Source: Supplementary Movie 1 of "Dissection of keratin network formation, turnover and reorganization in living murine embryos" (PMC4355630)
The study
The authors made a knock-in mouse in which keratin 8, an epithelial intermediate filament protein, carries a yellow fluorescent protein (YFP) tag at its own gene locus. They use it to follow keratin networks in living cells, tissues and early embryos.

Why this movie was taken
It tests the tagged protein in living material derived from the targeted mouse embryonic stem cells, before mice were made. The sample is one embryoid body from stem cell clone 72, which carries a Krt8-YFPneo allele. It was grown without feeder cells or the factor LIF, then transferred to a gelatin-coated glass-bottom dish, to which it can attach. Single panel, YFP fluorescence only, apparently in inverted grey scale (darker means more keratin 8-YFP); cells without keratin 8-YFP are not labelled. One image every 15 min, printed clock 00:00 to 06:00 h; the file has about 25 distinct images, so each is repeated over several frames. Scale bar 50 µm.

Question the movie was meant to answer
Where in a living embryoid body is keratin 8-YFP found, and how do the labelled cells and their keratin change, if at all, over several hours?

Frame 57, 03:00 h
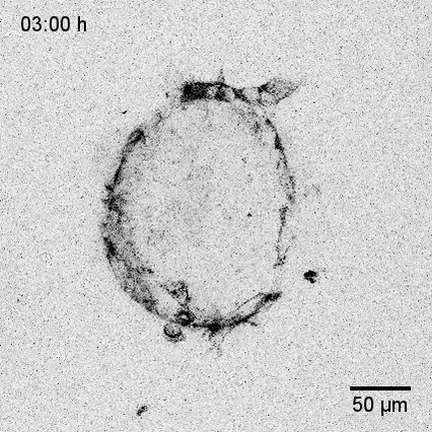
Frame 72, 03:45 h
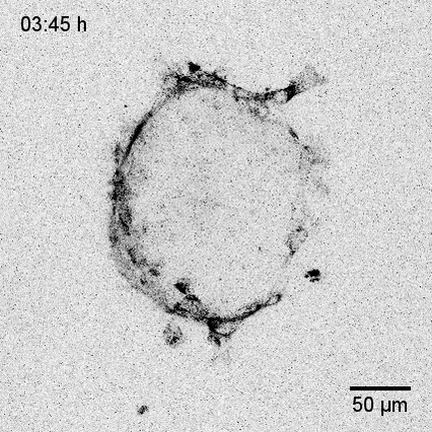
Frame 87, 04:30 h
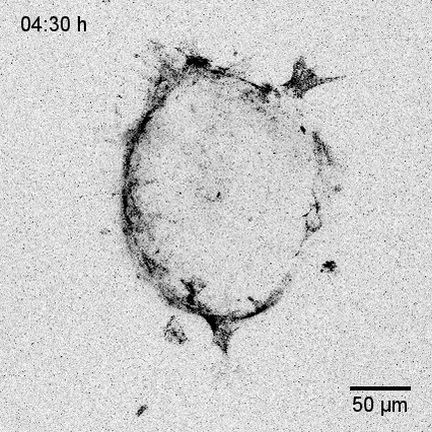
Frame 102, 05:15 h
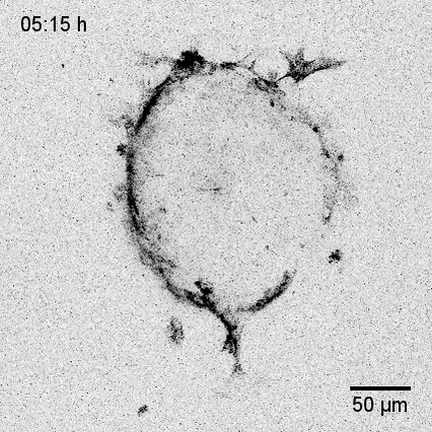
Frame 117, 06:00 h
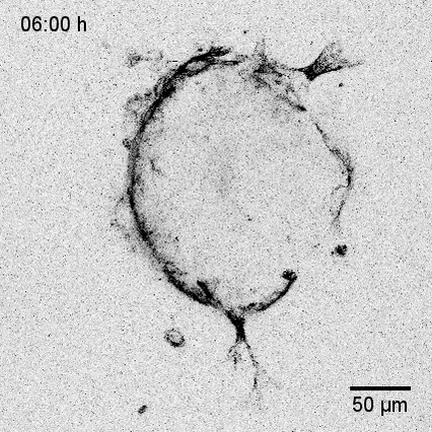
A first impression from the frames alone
Dense keratin withdraws and re-extends behind a faint front that stays out. The frames show a long thread at 04:15 h. By 04:30 h it has become a dense wedge nearer the rim, with a faint keratin patch still visible where the tip had been. The dense keratin then lengthens again, forks, and ends as a thick stalk with two branches at 06:00 h. In other epithelial cells, assembled keratin moves from the cell edge toward the nucleus (PMC4379186). My inference is that the bulk network and the cell's front are partly uncoupled: the network can fall back and refill an arm that remains extended. That would make it a slow load-bearing follower rather than the driver of protrusion. Focal change or real partial retraction could mimic this, because the membrane is unlabelled.

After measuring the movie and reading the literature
Faint keratin front leads patchy dense keratin
In one outgrowing arm of one embryoid body, a faint fan of keratin advances ahead of the dense keratin in 10 of 11 images, and a bright tip within it disappears once while the fan stays out, but neither of two apparent pull-backs could be shown to be movement of the dense network.

Without a membrane label, z-data or faster sampling, the key claim that a network falls back inside a cell that stays extended cannot be tested directly. What follows comes from one arm of one embryoid body.

The faint front is real. It exceeds all of 400 random background windows in 8 of 8 images from 03:45 to 05:30, though only modestly at 05:15. With equal blurring it leads the dense keratin in 10 of 11 images from 03:30 to 06:00, the exception being 04:15, and it advances about 33 µm from 04:00. It existed before the thread at 04:15, so it is not simply residue of a retraction. The upper-right arm shows little lag, so this is 1 of 2 arms measured. A survey around the whole rim was not specific enough to add to that count.

The first apparent withdrawal, 04:15 to 04:30, is the loss of a bright tip cluster while the faint fan stays: 19 of 24 analysis settings. Whether the main network moved depends on threshold: little in 16 settings, 17–19 pixels in the 8 where the tip counts as joined by a weak bridge. The tip band lost half its signal, but the wedge fluctuates too much to tell whether that keratin returned to it. Bulk withdrawal would need about 1.1 µm/min, faster than speeds used for assembled keratin in PMC4379186.

The second, 05:15 to 05:30, fails: the lowest dense signal drops in only 1 of 24 settings, so a branch became disconnected while the stalk forked. Thus neither of two events is withdrawal by both measures. Drift and global refocusing are unlikely; a local ruffle or a second cell in the late, two-lobed fan remains possible.

My reading, about 65% likely, is a keratin-poor lamella leading, with assembled keratin lagging and appearing patchily. 'Slow follower' has support in this arm; 'falls back and refills' is not shown, and load-bearing is untested.

The paper mentions keratin rearrangement in motile outgrowing cells and shows 0, 3 and 6 h only; its supplement adds nothing on this. The nearest result I opened, PMC3459943, reports keratin-free new lamellae and keratin as the last filament system to enter them. New here are only the setting and one transient tip loss: an ordinary case of known behaviour.

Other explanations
Probabilities concern the 04:15–04:30 step or the fan as stated, and are judgement, not calculation; they overlap.

1. Bulk withdrawal of dense keratin. For: tip drop in 19 of 24 settings, and in 8 of 24 even the connected edge. Against: 16 of 24 connected-edge settings; the weak bridge; about 1.1 µm/min would be needed, against 0.12–0.48 µm/min for assembled keratin in PMC4379186. The mass budget does not decide. About 15%.

2. Lamella bunches into a ridge at 04:15 and re-spreads. For: the fan narrows then widens. Against: tip-band signal halves. About 25%.

3. Local focus or ruffle height. Against: debris and ring-cell sharpness unchanged; the paper's confocal images are described as maximum projections, not confirmed for this movie. A local lift cannot be tested. About 10%.

4. Faint patch or right branch is a second cell. For: the fan becomes wide and two-lobed, with a curtain to the right at 05:30–05:45. Against: on the arm's axis at 03:45–04:30. About 15% early, 35% late.

5. Real partial retraction of the cell. Against at 04:30: faint edge 377 to 380 px. For at 05:45–06:00: the left branch shortens with its faint contour.

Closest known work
Nearest: PMC3459943 (opened at passages). Same: protrusion leads, new lamella keratin-free, older lamella keratin-positive, keratin 'the last cytoskeletal filament system to enter lamella'. Differs: EGF-treated gastric cancer cells, actin also labelled. Left as new: only the setting (endogenous keratin 8-YFP, embryoid-body outgrowth) and one loss of a bright tip while a faint fan stays.

PMC7924876 (opened): new keratin forms at the leading edge of migrating HaCaT cells and joins the network; latrunculin B retracts the network with peripheral anchors kept. Differs: keratinocytes, drug.

PMC7067805 (opened): keratin density falls toward the front of migrating keratinocytes; actin flow faster than keratin flow.

PMC5603733 (review, opened): mature filaments often absent from protrusions, keratin particles in lamellipodia; cites Kölsch 2010 and Weber 2012, not opened.

PMC4379186 (opened): transport model; speed range used.

PMC9751397 (opened at passages): same reporter in visceral endoderm; no such behaviour in the passages read.

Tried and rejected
Rejected on checking: my own earlier claim that 05:15–05:30 shows a real 8–13 µm fall-back. It appears only in the connected edge (16 of 24 settings), not in the lowest dense component (1 of 24), so it is disconnection. Weakened: the mass-budget argument, since wedge signal fluctuates more than the tip signal lost. The 24-sector survey was not specific to arms. An integrated-signal test with contaminated null windows was redone. Kymograph mixed the branches. Drift, global focus and repeated frames rejected as causes. Bleaching not calibrated: the ring cell dims, debris and total signal do not. Could not be run: membrane edge, z-position, cell identity, faster sampling. Searches: checks.

